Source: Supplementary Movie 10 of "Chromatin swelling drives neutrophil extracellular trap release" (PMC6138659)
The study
The authors stimulate neutrophils isolated from the blood of healthy human donors to release their DNA as NETs (NETosis), and follow single cells in real time with fluorescence microscopy, reflection interference contrast microscopy (RICM) and atomic force microscopy to study the physical side of the process.

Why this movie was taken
It is one of three RICM movies on different substrates, made to look at adhesion. Here living neutrophils, activated with 100 nM PMA (phorbol-myristate acetate, a chemical trigger of NETosis), lie on an ibidi treat surface, the same surface as in the authors' confocal movies. Single grey-scale panel, no fluorescent marker: RICM images the interface between cell and substrate. In general, in RICM, dark areas are those where the cell's underside is very close to the surface, and brighter areas are further away. The printed clock (h:min) runs from 00:06 to 03:14, about 1 min per frame over 189 frames; its zero is presumably the activation, but this is not stated. Scale bar 10 µm.

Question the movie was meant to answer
How does the contact between neutrophils and the substrate change over time after PMA activation?

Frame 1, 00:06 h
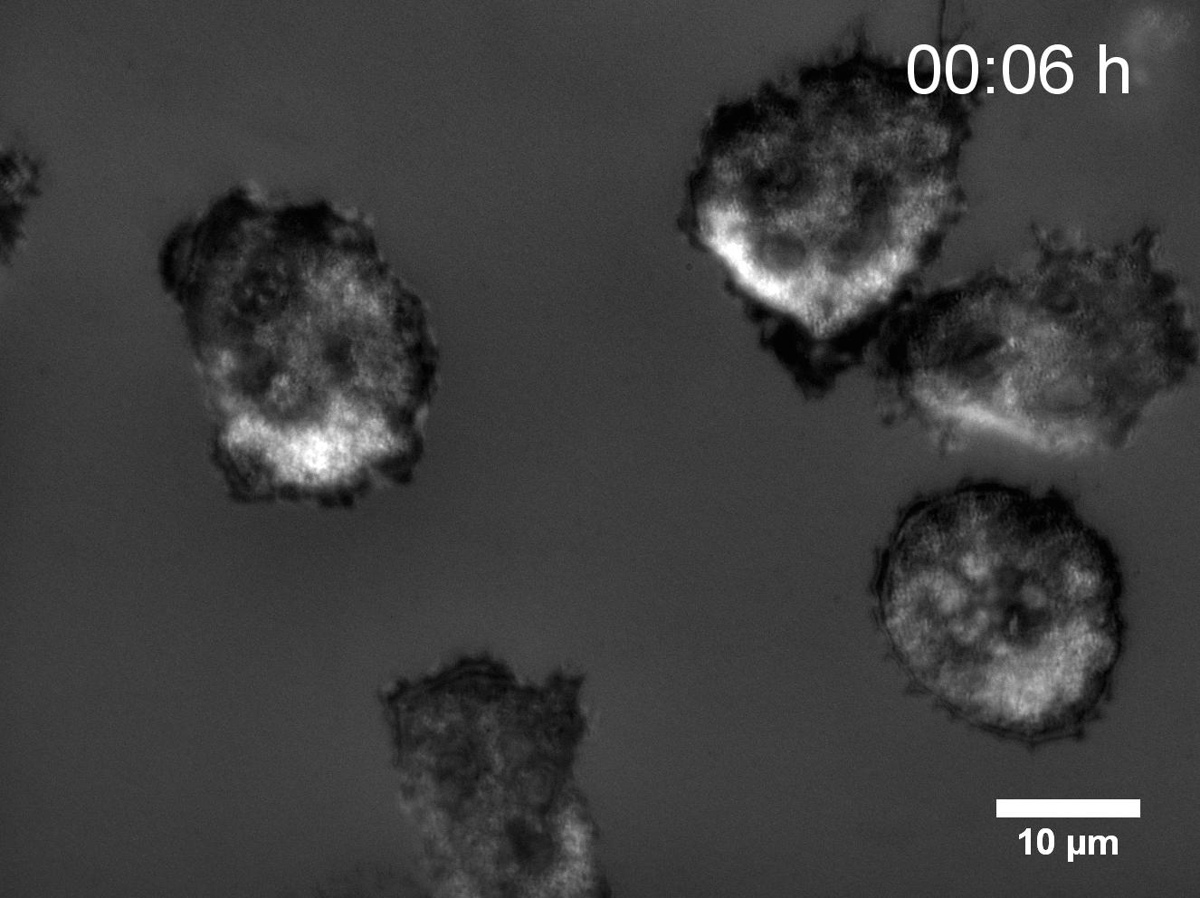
Human neutrophils are short-lived blood cells that crawl, engulf microbes and, under strong stimulation, can decondense their chromatin and expel it as a NET. PMA mimics diacylglycerol and switches on protein kinase C directly, bypassing surface receptors. From other work, this activates integrins [PMC7502743], and neutrophils flatten before their nuclei swell [PMC10418979]. Adhesion normally depends on integrins such as Mac-1 being coupled to cortical actin, and the movie asks how long that grip lasts as the cell moves toward NETosis.

At 00:06 the cells are already attached and spread: the complete ones measure roughly 18–24 µm along their longest axis, well beyond the 10 µm or so of a neutrophil in suspension. Their closest contact lies along the margin, where a dark, ragged rim bears short spikes, probably actin-driven ruffles and filopodia. Further in, the underside is mottled, with patches held farther from the substrate, so adhesion is uneven. Several cells look polarised: each has a bright, lifted zone on one side, and in two of them a dark, attached fringe lies beyond it, perhaps a tail or a new protrusion. The lifted zones all face roughly the same way, so fluid flow or slightly oblique illumination may contribute to this apparent polarity. One cell is rounder and more symmetrical, so spreading is not synchronous. Nothing here yet indicates NET release.

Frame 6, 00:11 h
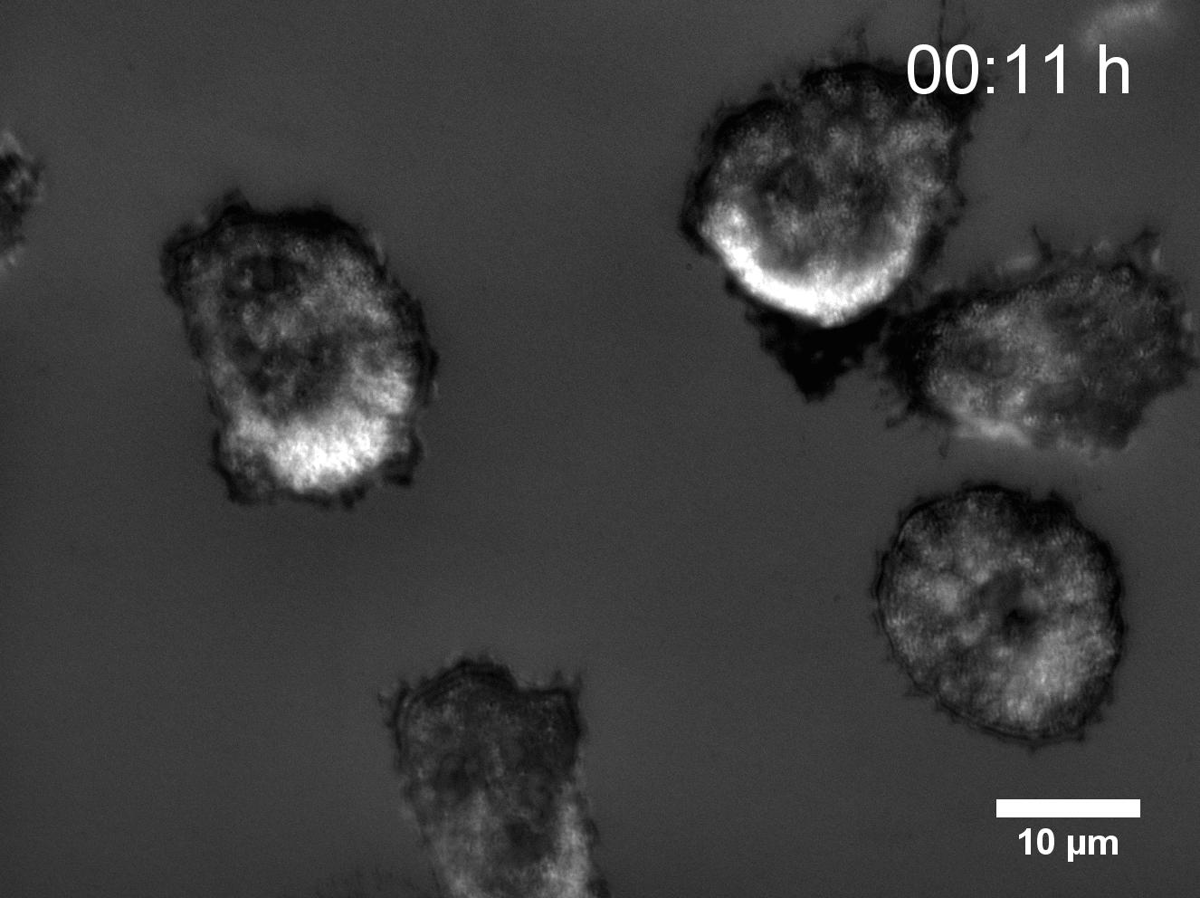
The neutrophils are holding their ground while their undersides keep remodelling. In five minutes no cell moves by a noticeable part of its length, although crawling neutrophils often cover several micrometres per minute, so PMA has probably locked them in place with integrin adhesions all around the margin. The dark fringes beyond the lifted zones neither advance nor withdraw clearly, which makes an active tail or leading edge less likely; they look more like thin, anchored sheets.

Inside these stable outlines, the mottling rearranges from minute to minute, suggesting a live actin cortex still moving the membrane up and down. In the upper cell the lifted band changes from a pointed V to a smooth arc, as if cortical tension were rounding the cell body above its attached fringe. The elongated neighbour loses much of the lifted strip along one side, apart from a small flap around 00:10, perhaps a ruffle. Nothing indicates detachment or NET release.

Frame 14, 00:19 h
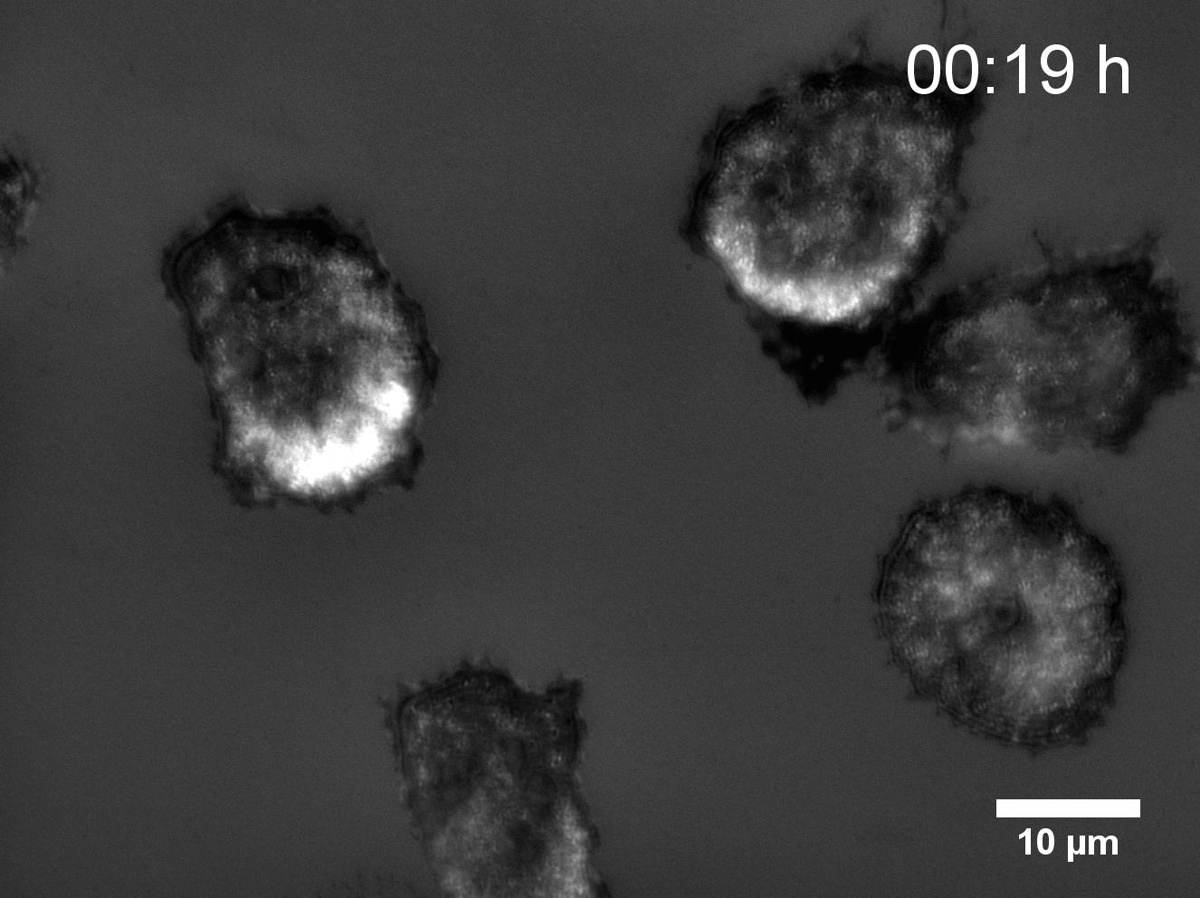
The neutrophils still hold their whole contact area at 00:19; the grip is remodelled within fixed margins, and no edge has begun to peel. The two polarised cells diverge: in the upper one the lifted band fades gradually, so the cell body has probably settled closer to the substrate, while in the left cell the lifted zone strengthens and reaches further up one side, mainly between about 00:13 and 00:17. Opposite trends under the same PMA dose suggest local differences in cortical tension rather than a shared step toward NETosis, though tension itself is not measured here.

The left cell also has a sharper, ringed dark spot about 3 µm across, and the round cell keeps a smaller one near its centre. These could be patches of membrane pressed down, or vacuoles just above it; a slight focus shift may have sharpened them. The elongated cell darkens along its far end, suggesting closer contact there. Nothing indicates NET release.

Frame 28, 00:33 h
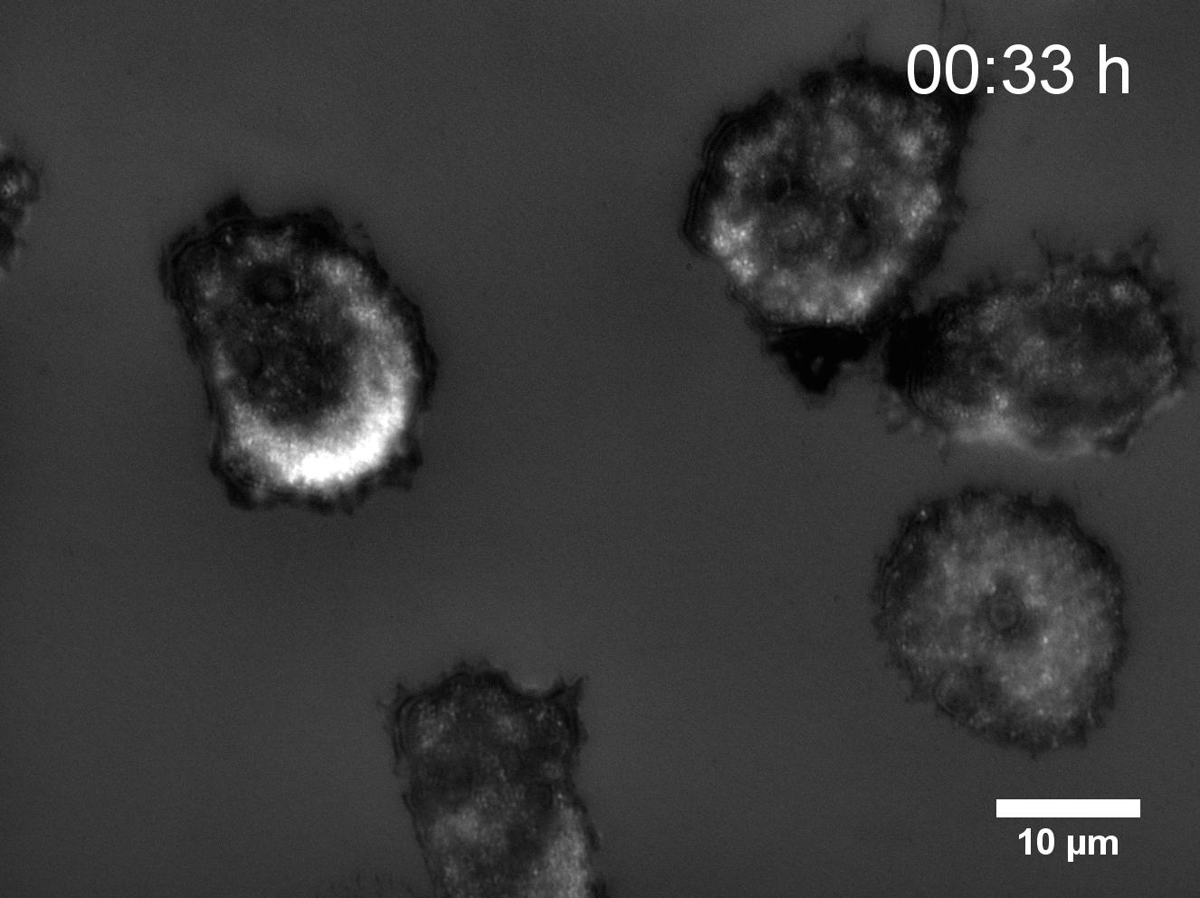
The neutrophils keep their grip on the substrate but redistribute it beneath nearly fixed outlines. In the upper cell the lifted band keeps fading, fastest after about 00:28, and breaks into patches, so the cell body is probably settling as cortical tension evens out. Its attached fringe becomes more compact and sharply bounded. The left cell instead gathers its lifted zone into a smooth crescent around a darker, closely apposed centre, so the two still diverge.

The elongated cell shifts its closest contact toward the end facing the upper cell, while the broad dark zone at its far end thins and that margin rounds slightly. The tighter contact noted there earlier was therefore temporary, and this may be a small local loosening. The round cell's underside becomes more even.

Small ringed spots now stand out in the upper cell, and those in the left and round cells persist in place, which favours vacuoles or stable membrane invaginations over passing cortical flicker. Nothing indicates NET release.

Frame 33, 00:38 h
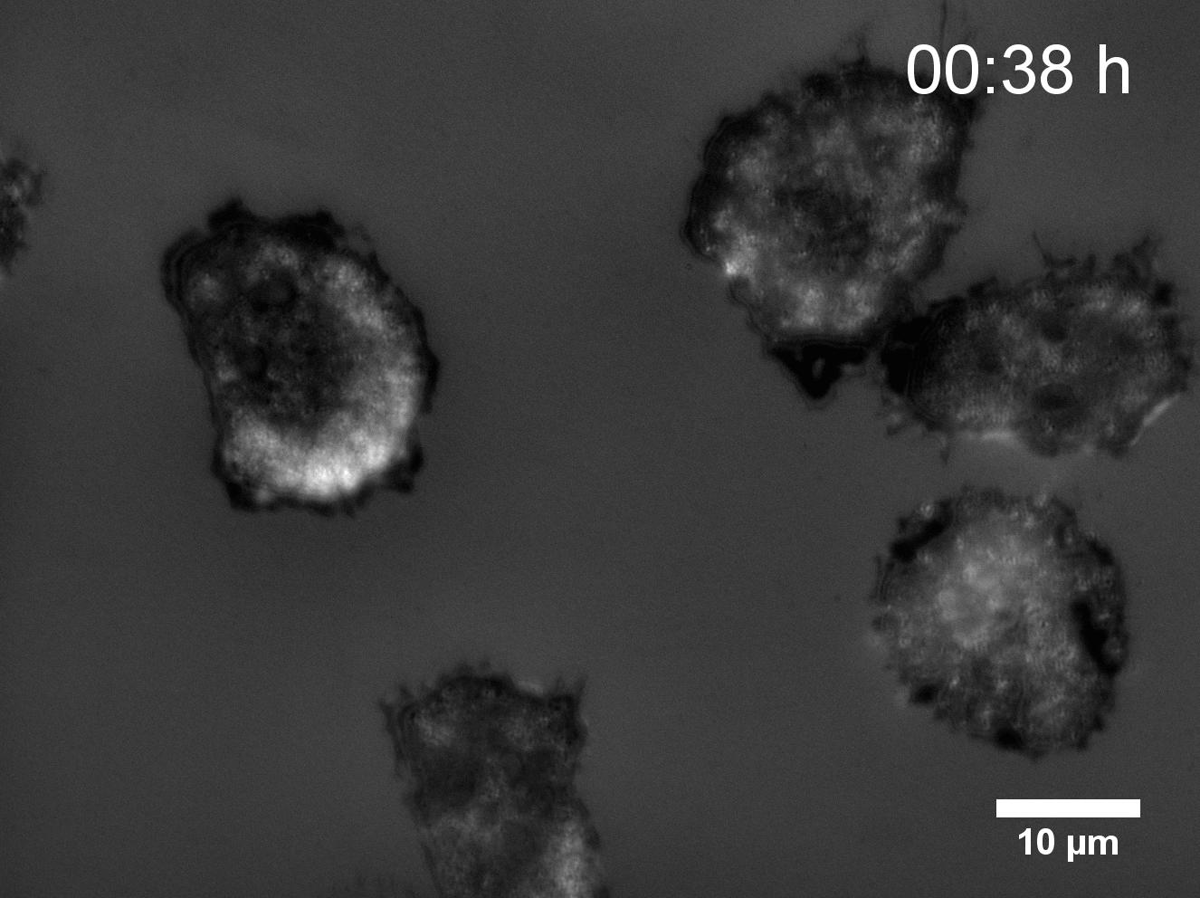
The round neutrophil is the first to reorganise its contact abruptly. From about 00:34 broad zones of its margin settle closer to the substrate; between 00:36 and 00:38 they give way to sharply bounded, very close contacts at several places along the rim, the largest beside the flank facing away from the left cell, while its centre stays farther from the substrate. Its outline does not shrink, so it is not detaching. Probably the cortex is losing its even support and the cell body is drawing inward, leaving thin membrane sheets anchored at the rim, much like the upper cell's fringe. Local membrane collapse onto the surface is an alternative; thin sheets can also look extra dark in RICM. A small focus step at 00:37 affects the whole field, but only this cell gains such patches.

The other cells even out: the left cell's lifted crescent weakens, ending its divergence from the upper cell, whose lifted patches keep fading. The elongated cell settles along its raised side and gains two round dark spots. The round cell's central spot and the upper cell's rings have faded, so those were less stable than I suggested. Nothing shows NET release.

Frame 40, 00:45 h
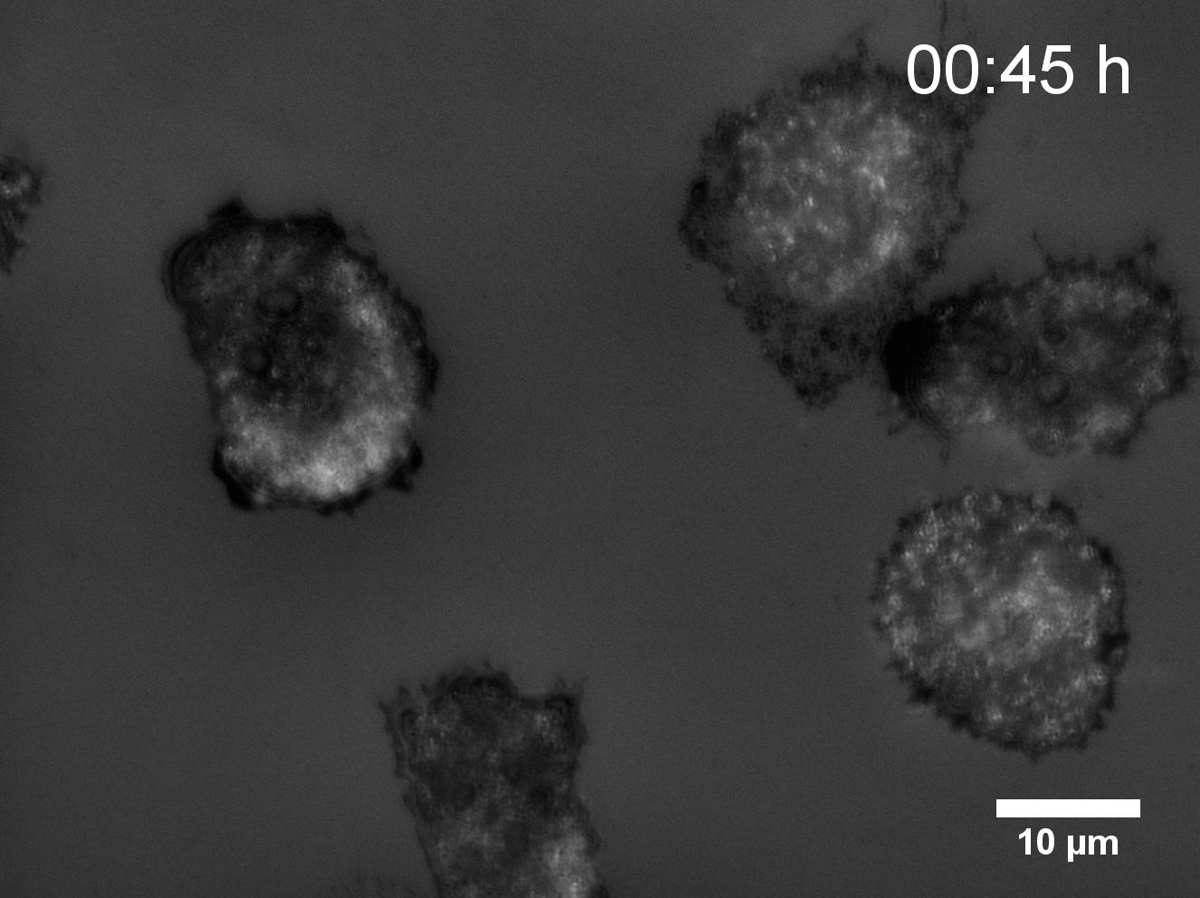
The upper neutrophil now makes the switch that the round one has just completed: both exchange broad, very tight contacts for a finely speckled underside, without their outlines shrinking. In the round cell the dark marginal patches fade between about 00:40 and 00:44, so they were a brief stage rather than lastingly anchored sheets, as I had suggested. The upper cell holds its compact fringe until 00:42; within three minutes it becomes a porous mesh dotted with pinpoint contacts, while the cell's centre lifts and turns evenly grainy. Probably the actin cortex is coming apart, so membrane once pressed down in sheets stays attached only at scattered points. Vesicle fusion from degranulation could also roughen the membrane.

The elongated cell instead condenses its close contact into a sharply bounded cap beside the upper cell, perhaps its own version of the preceding stage. The left cell's crescent weakens further and its ringed spots sharpen in place, again favouring vacuoles or invaginations there. Nothing shows NET release.

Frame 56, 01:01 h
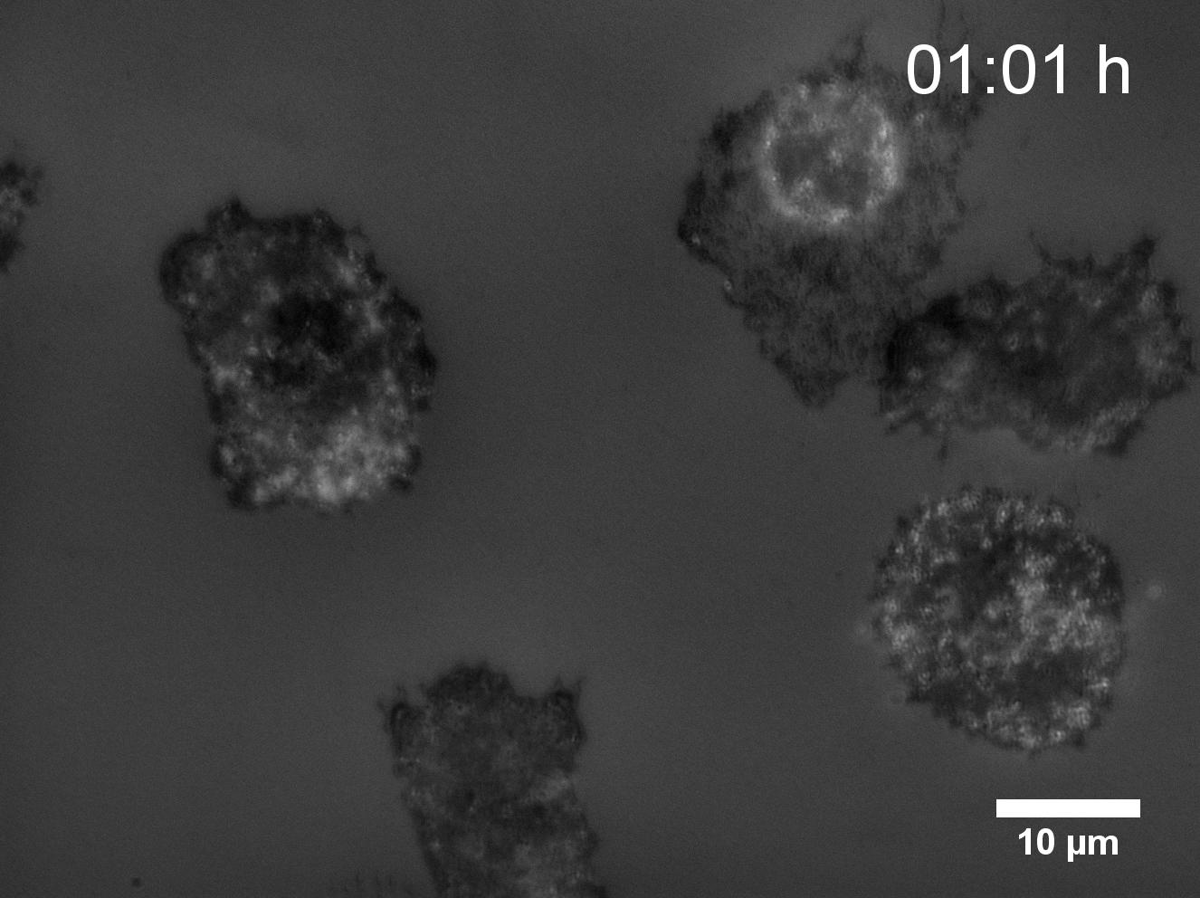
The upper neutrophil now rounds up while leaving its old footprint on the substrate. Its lifted, grainy centre holds steady until about 00:50, then draws in from roughly 13 to about 10 µm, mostly by 00:58, and ends as a sharp ring, about the width of an unspread neutrophil. Around it the outline stays fixed, but the mesh becomes a thin, fibrous sheet. Probably the cell body, no longer held out by an intact cortex, is pulled in by membrane tension or remaining actomyosin, while adherent membrane stays behind. A swelling nucleus could also help round it, but RICM cannot show chromatin. An unchanged outline is therefore weaker evidence of whole-cell adhesion than I implied.

The elongated cell's tight cap shrinks through most of this interval and is almost gone by 01:01, and from about 00:53 the left cell's crescent and dark rim break into mottling, so both may be entering the speckled stage. Their ringed spots have faded, weakening the case for lasting vacuoles. The round cell stays speckled, with patches settling closer, and does not yet follow the upper one.

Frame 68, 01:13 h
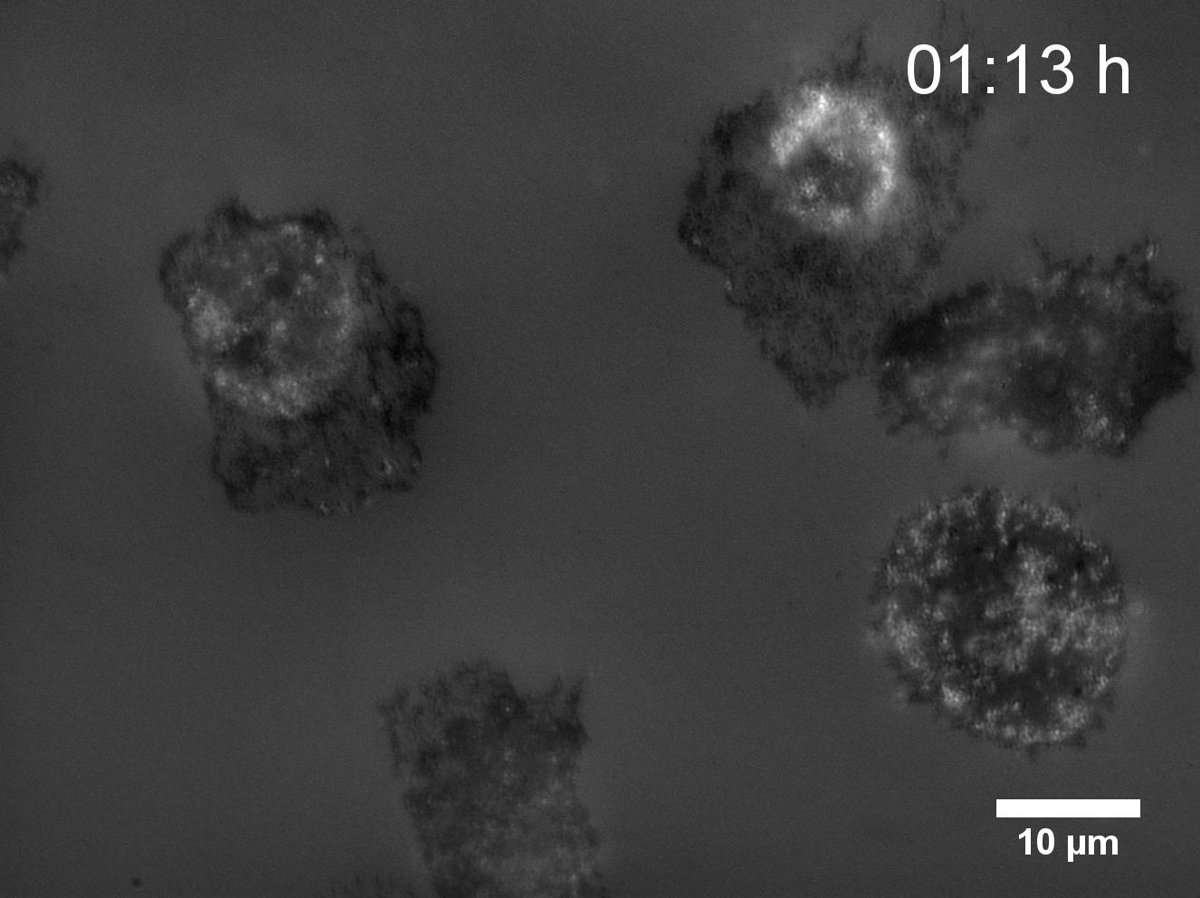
The left neutrophil now follows the upper one, pulling its body together over a footprint that stays anchored. It holds its mottled contact until about 01:03. By 01:05 its dark central contact has broken up and the body has left the end where its underside was already lifted; it then draws in more slowly toward the opposite side, into a lifted, grainy disc about 12 µm wide. The vacated area becomes a thin sheet with streaks, probably membrane and retraction fibres still stuck to the surface. This repeat supports loss of cortical support followed by rounding. The round cell, though, stays speckled without rounding, so the delay varies between cells.

The upper cell, already round for about 15 minutes, changes in one step: between 01:12 and 01:13 one side of its base lifts strongly while the rest stays low. No other cell steps with it, so this is not a focus shift. Something has probably given way in that cell; rupture of the plasma membrane is a candidate, since PMA-treated neutrophils on this surface, seen by confocal microscopy, round up, fill with chromatin and can burst within about 15–25 minutes. The contact image cannot confirm it.

The partly visible lower cell loses its dark rim to a faint mesh, probably starting the same breakdown. The elongated cell regains tight contact at both ends, so I was too early in suggesting it was entering the speckled stage.

